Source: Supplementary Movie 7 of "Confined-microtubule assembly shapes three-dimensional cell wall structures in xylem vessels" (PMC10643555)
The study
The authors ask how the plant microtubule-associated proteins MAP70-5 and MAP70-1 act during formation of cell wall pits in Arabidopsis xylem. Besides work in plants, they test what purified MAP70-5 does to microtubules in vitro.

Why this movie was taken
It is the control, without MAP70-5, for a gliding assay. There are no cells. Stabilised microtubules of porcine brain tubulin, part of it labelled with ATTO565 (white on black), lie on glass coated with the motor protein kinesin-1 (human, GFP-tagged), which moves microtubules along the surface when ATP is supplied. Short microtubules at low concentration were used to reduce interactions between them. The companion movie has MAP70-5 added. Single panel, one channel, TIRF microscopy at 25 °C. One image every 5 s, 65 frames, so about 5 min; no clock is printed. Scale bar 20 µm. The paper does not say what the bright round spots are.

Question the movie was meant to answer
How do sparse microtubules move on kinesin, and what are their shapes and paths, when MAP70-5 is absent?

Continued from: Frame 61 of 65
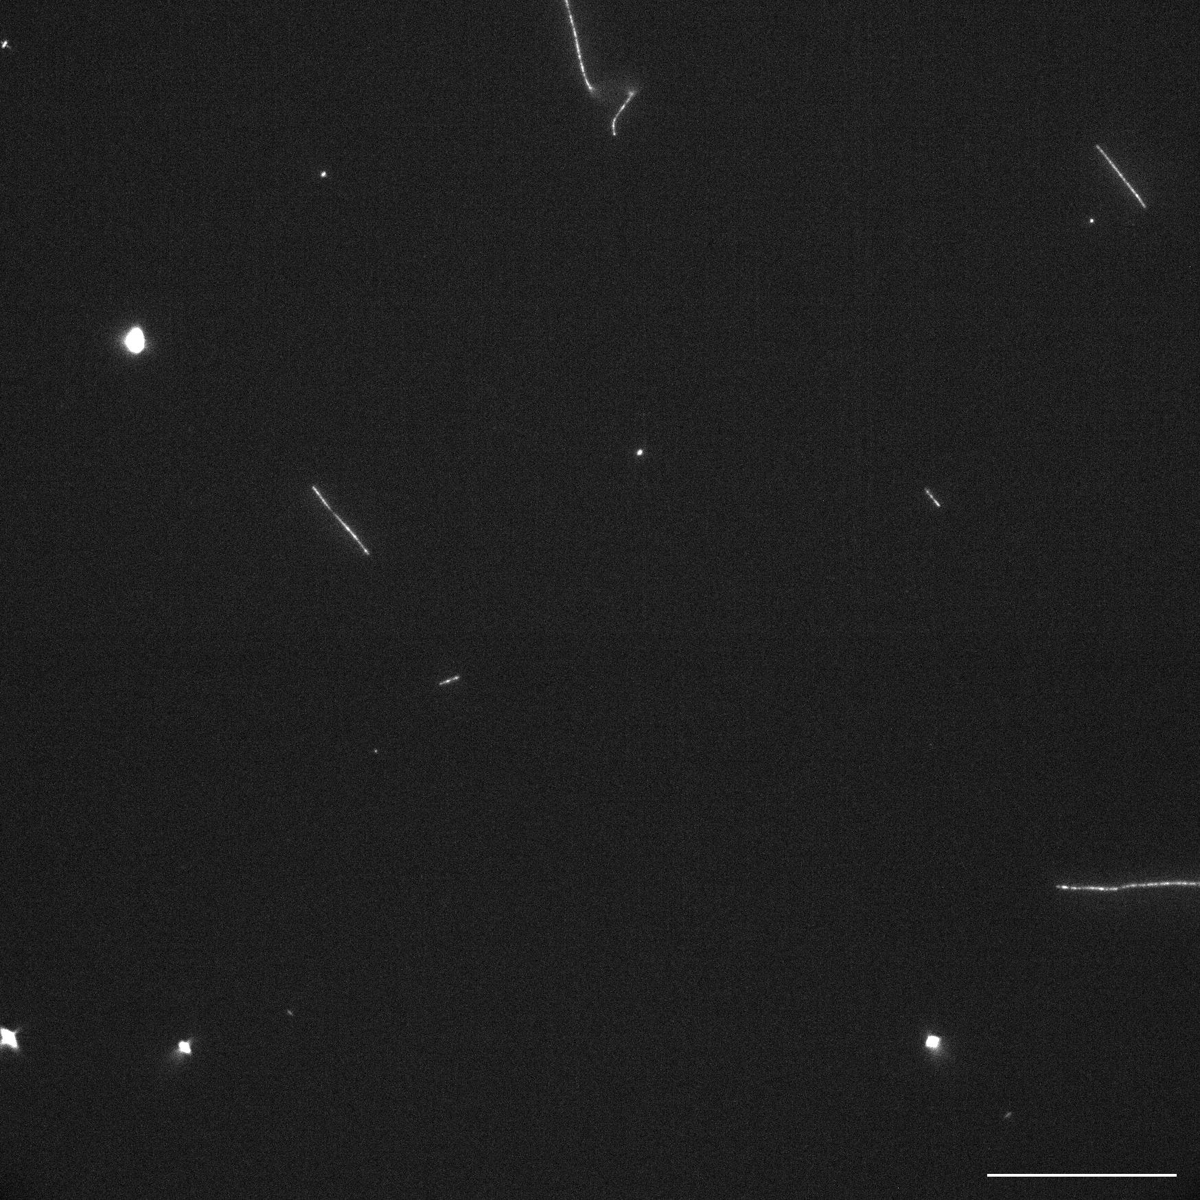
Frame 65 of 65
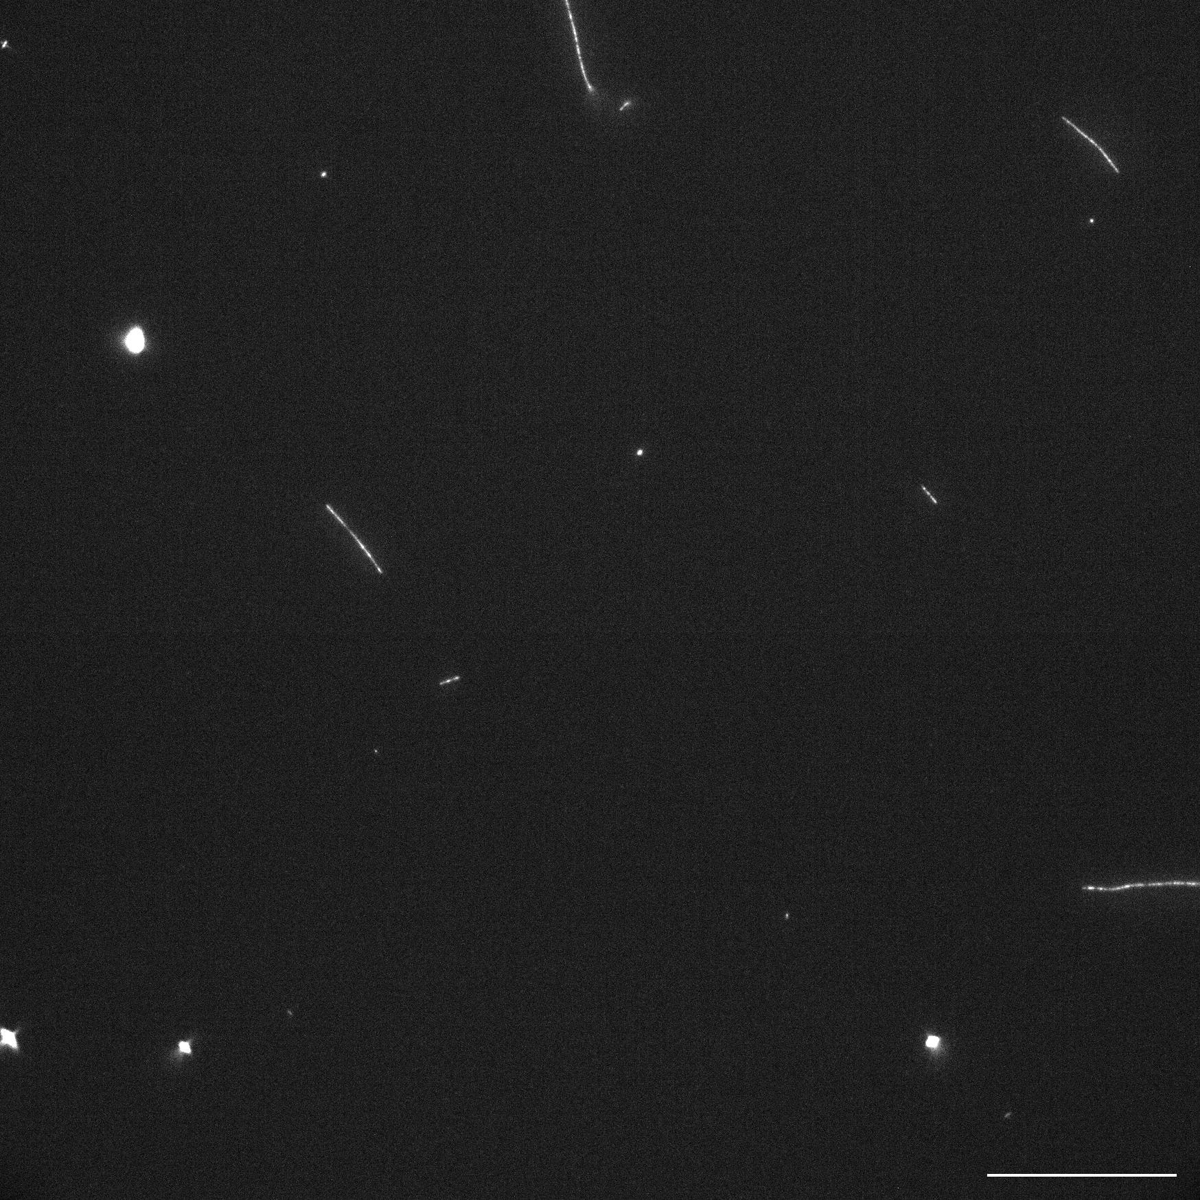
Kinesin-1 has fed almost all of the longest microtubule's rear into its raised loop, leaving only about 1.3 µm sharp. The tail advances unevenly at about 0.15 µm/s, while the point where the rear dims shifts roughly 1 µm back toward the tail. The foremost rear motors have probably let go, leaving few to push. The front corner does not move and the link stays almost invisible, yet the front's label pattern still slides away from that corner at about 0.09 µm/s. The filament is therefore still continuous, with roughly 7 µm of lattice arched above the TIRF layer, across a gap of about 4 µm.

The right fragment sits still for 15 s, then jumps about 0.6 µm in 5 s, and the left does not move, as expected with only one or two motors beneath each. The formerly buckled filament slows to 0.14 µm/s and the left one to 0.13, yet the upper-right one keeps 0.23 while curving with no contact, so uniform ATP loss alone cannot explain the slowing.

Without MAP70-5, then, most microtubules glide smoothly on straight or gently curving paths, but occasional sharp turns and buckles also occur.

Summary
Anchored kinesin-1 uses ATP to step along stabilised microtubules, pushing each across the glass. The leading tip finds the next motor and sets the path; the shaft follows through bends that mostly stay fixed on the glass. After a near-motionless first interval, which the companion movie shares and is probably frame timing, most microtubules glide at about 0.32–0.35 µm/s, independently of one another. Around 20–50 s, a short microtubule crosses a longer one without bundling but leaves a kink. Motors buckle that kink into an S by 65 s; it springs open at about 85 s, and the filament is clear and intact by 125 s. The longest microtubule's front swings free from about 95 s and is recaptured by 145 s. Motors draw out a microtubule held at the large bright spot from about 160 s and free it by about 190 s. From about 230 s the longest microtubule buckles. Its linking stretch fades from view by 285 s, but lattice keeps threading past the fixed front corner to the end, so it has arched off the glass and not broken. Most filaments have slowed to about 0.13–0.23 µm/s by the end.

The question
Without MAP70-5, sparse microtubules glide singly and mostly smoothly, straight or gently curved, in varied directions (frames 1, 14, 26 and 43). They show no lasting bundles and no persistent circling. Exceptions include turns of roughly 30–75° on open glass, a reversible buckle (frames 11–26) and a late buckle (frames 46–65). Strong bending therefore does not require MAP70-5, though it is uncommon here. The movie answers the question clearly for typical shape and path. It answers only partly for speed and for how often bends occur: there are about a dozen filaments, some leave view, and speed drifts. It cannot show what MAP70-5 changes.

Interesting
1. Microtubules buckle where the rear outruns the front. In the late buckle the rear makes about 0.2 µm/s and the front only 0.08–0.17, so roughly 7 µm of lattice ends up raised off the glass. Neither filament breaks. In other gliding assays, high curvature alone rarely led to breaking and nearly all breaks followed pinning of the leading tip (PMC9719553); here both fronts kept moving. I am confident of the compression and of continuity, but not of what resists. Labelling kinesin and the lattice together, at varied motor density, would test this; imaging above the TIRF layer would show the arch itself.

2. Two fragments near 2.7 µm stall, restart and sometimes pivot (frames 49–65), while longer filaments run more evenly. One or two engaged motors could explain this; my confidence is moderate, with only two examples. Pause frequency should fall with filament length and with kinesin density.

3. Most filaments slow by nearly half over 5 min, but unevenly. In the companion movie, taken at the same frame interval, the typical speed falls only from about 0.42 to 0.37 µm/s, so the slowing is not inherent to the assay. Local ATP depletion, photodamage or motor loss could contribute; the slowing is clear, its cause uncertain. Adding ATP regeneration, reducing light exposure and moving to an unexposed field would separate these. Any MAP70-5 comparison should match times after ATP addition.

